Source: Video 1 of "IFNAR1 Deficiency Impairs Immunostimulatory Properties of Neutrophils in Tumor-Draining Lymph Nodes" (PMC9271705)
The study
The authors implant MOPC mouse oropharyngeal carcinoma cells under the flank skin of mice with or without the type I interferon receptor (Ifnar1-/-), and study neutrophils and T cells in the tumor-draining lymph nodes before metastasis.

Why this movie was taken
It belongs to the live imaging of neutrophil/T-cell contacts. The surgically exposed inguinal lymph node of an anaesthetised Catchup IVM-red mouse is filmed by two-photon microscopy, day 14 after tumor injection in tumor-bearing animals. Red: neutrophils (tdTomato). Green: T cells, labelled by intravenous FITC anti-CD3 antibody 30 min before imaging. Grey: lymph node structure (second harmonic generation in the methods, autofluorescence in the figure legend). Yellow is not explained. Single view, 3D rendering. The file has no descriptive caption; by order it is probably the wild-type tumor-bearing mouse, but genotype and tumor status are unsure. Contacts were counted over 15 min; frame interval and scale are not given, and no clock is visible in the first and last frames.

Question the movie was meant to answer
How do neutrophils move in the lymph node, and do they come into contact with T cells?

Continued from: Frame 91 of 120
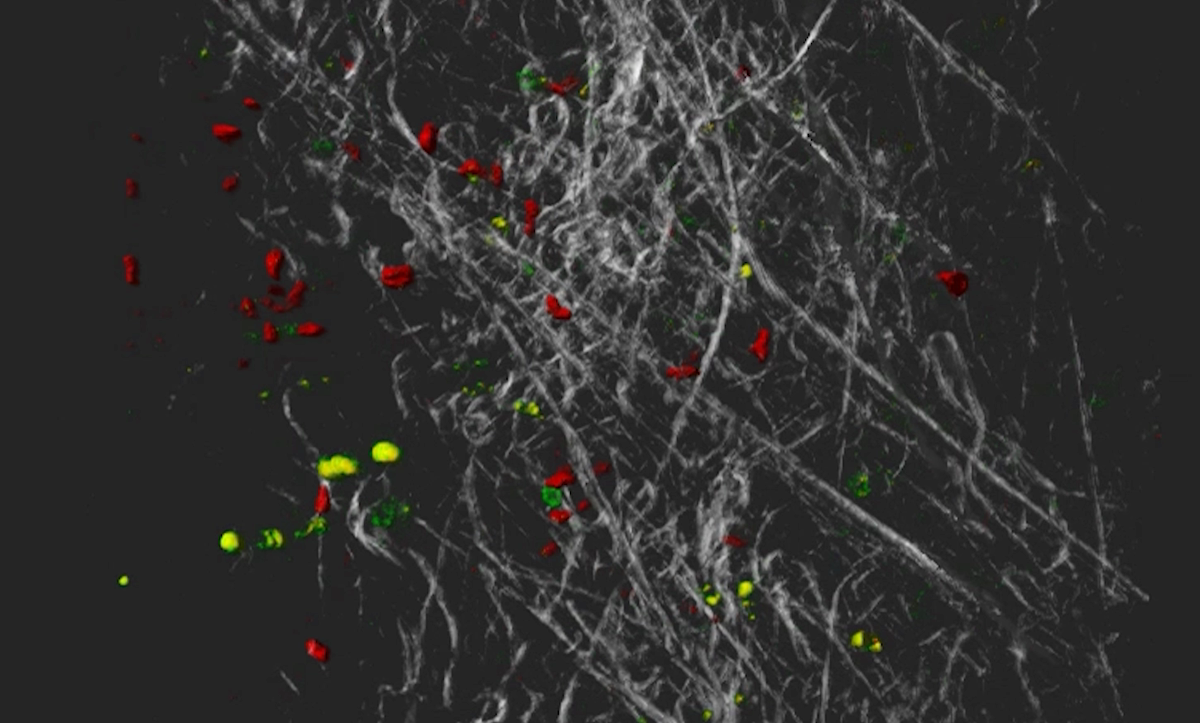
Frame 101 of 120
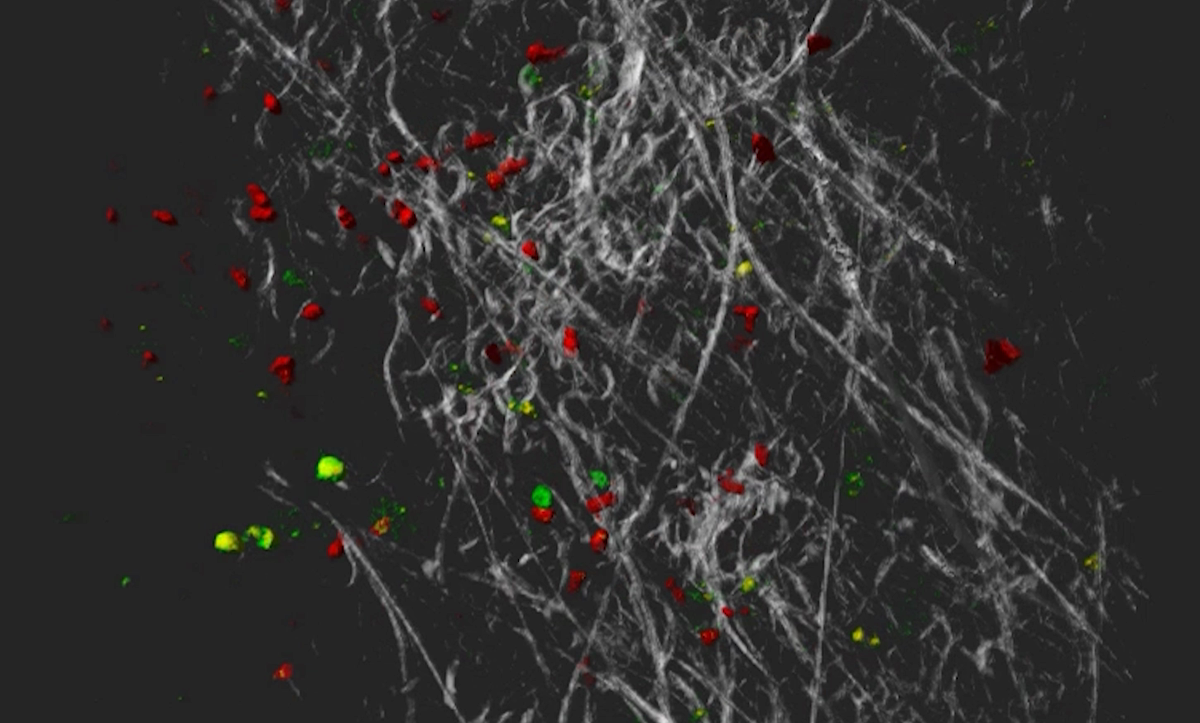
The isolated anti-CD3-positive cell keeps neutrophil company, but the partners have changed again. The neutrophil on one side is gone, while one presses against the opposite side, where a smaller one lay before. That could be the same cell staying, so at least one contact may outlast the others. The T cell stays in place relative to the collagen.

A second round anti-CD3-positive cell now lies about two cell widths away, with an elongated neutrophil close against or just below it and two more strung out beyond. It may have crawled in, making it the first sign of a mobile T cell here, or come into the imaged depth as the collagen pattern changed again. Several neutrophils nearby carry specks of mixed signal, perhaps bound or ingested antibody, or bleed-through.

At the fibre-poor margin, the tight neutrophil group has dispersed, so it lasted no more than a view or two. The neutrophil reaching toward the large mixed body now lies away from it, so that contact, if real, was brief. The body is single again and its separate neighbour has gone, more likely with depth than by crawling. Another neutrophil overlaps a speckled anti-CD3 body. More neutrophils are visible than before, including several by the dense collagen.

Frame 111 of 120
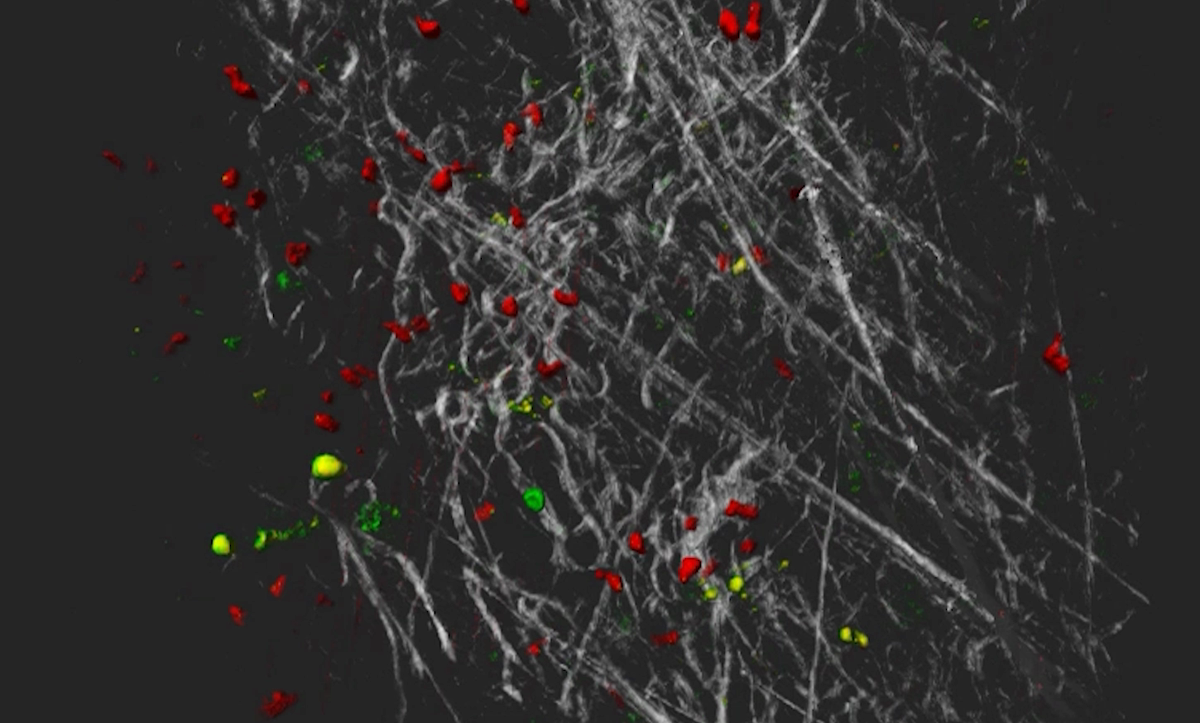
The neutrophils have disengaged from the isolated anti-CD3-positive cell, ending the run of close company seen since frame 61. The one pressed against it is gone, and the nearest now lies a little over one cell width away on the other side. That may be the same cell after crawling off, but identity is uncertain. The T cell remains whole, round and in place, so even the contact I thought might outlast the others was temporary. This fits brief, repeated scanning better than stable pairing or engulfment.

The second round anti-CD3-positive cell has also disappeared, together with the elongated neutrophil beside it. It may have crawled away or left the imaged depth, so its mobility remains unproven.

Neutrophils have meanwhile become more numerous, with more than forty visible against roughly two dozen at the start. Nearly all the gain lies among the collagen, while the fibre-poor margin holds about as many as in the previous two views. Recruitment, crawling in from neighbouring tissue or a change of depth could each add cells. Several gather by the dense collagen near small mixed bodies, and two flank another such body farther off, but those bodies remain doubtful T cells. At the margin, the speckled anti-CD3 body has lost its overlapping neutrophil, another short-lived association.

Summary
Neutrophils patrol the node's outer, collagen-rich tissue as a changing and growing population, while the few bright anti-CD3-positive bodies stay fixed relative to the collagen. In frame 1, roughly two dozen tdTomato neutrophils lie mostly at the fibre-poor margin. Through frame 51 their number is steady while they rearrange and alternate between elongated, lobed and compact shapes, consistent with amoeboid crawling. At frame 61 the balance shifts from the margin into the collagen, and by frame 111 more than forty are visible, nearly all of the gain among the fibres. Crawling in, recruitment or changed depth could explain this.

The isolated round anti-CD3-positive cell, the best T cell candidate, stays unengaged through frame 51. Neutrophils abut it on both sides at frame 61, one sits just off it at 71, one overlies it at 81, others abut it at 91 and 101, and all have left by 111. It remains whole and in place. The process is probably serial scanning by motile neutrophils around an arrested cell. The movie is only twelve undated views, each held for ten frames, and the shifting collagen pattern suggests changes of depth, so speeds, most individual paths and contact durations are unavailable.

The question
The movie answers partly. Neutrophils are probably motile, but unevenly so. One near the isolated T cell stays almost still from frame 21 to 41, probably from frame 11, while one among sparse distant fibres, if it is the same cell, advances in one direction over frames 11–41 by one to nearly three cell widths per view. Speed cannot be read without a clock. In uninflamed nodes, neutrophils crawl randomly at about 6 µm/min (PMC6754587).

Close association with a probable T cell is best supported at frames 61 and 81–101. Partners appear to change, favouring repeated, temporary contacts. This rests on one cell, and overlap in depth could mimic touching. As neutrophils crowd into the fibres, chance meetings also rise: about one in twelve randomly placed spots of this cell's size would be touched in as many views, so attraction is not shown. The candidate contacts at the margin (frames 21–41 and 91) are weaker, because those bodies may not be T cells. The movie shows no functional effect and cannot compare genotype or tumor status.

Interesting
1. The isolated anti-CD3-positive cell moves no more than the tissue around it, unlike typical crawling lymph node T cells. Anti-CD3 ligation can give T cells a stop signal (PMC6277866), so the label may have arrested it, or it may be dying or engaged with an unlabelled cell. I am confident it is stationary, but not why. A genetic T cell reporter imaged with and without the antibody, plus a viability dye, would test this.

2. The mixed bodies do not behave like the isolated cell. Several gain tdTomato-channel signal together at frame 41 and stay that way without adjacent neutrophils, whereas the isolated cell gains none. A change in signal balance probably revealed real emission from autofluorescent cells or antibody-laden phagocytes; gradual uptake is unlikely. Confidence is moderate for the shared change, low for identity. Macrophage labelling, Fc-receptor blockade, and isotype and unlabelled controls would help.

3. Neutrophils gather transiently around the T cell (61–101), most tightly at the margin (91), and by dense collagen (101–111), as their number doubles. Small swarm-like attraction, shared fibre routes or recruitment caused by surgery and imaging could explain this; laser damage was used to recruit neutrophils into nodes elsewhere, while their number did not rise during ordinary imaging of uninflamed nodes (PMC6754587). Confidence is moderate for gathering, low for cause. Continuous depth-corrected tracking, comparison with randomised paths, unexposed controls, and blocking LTB4 or CXCR2 would test it.

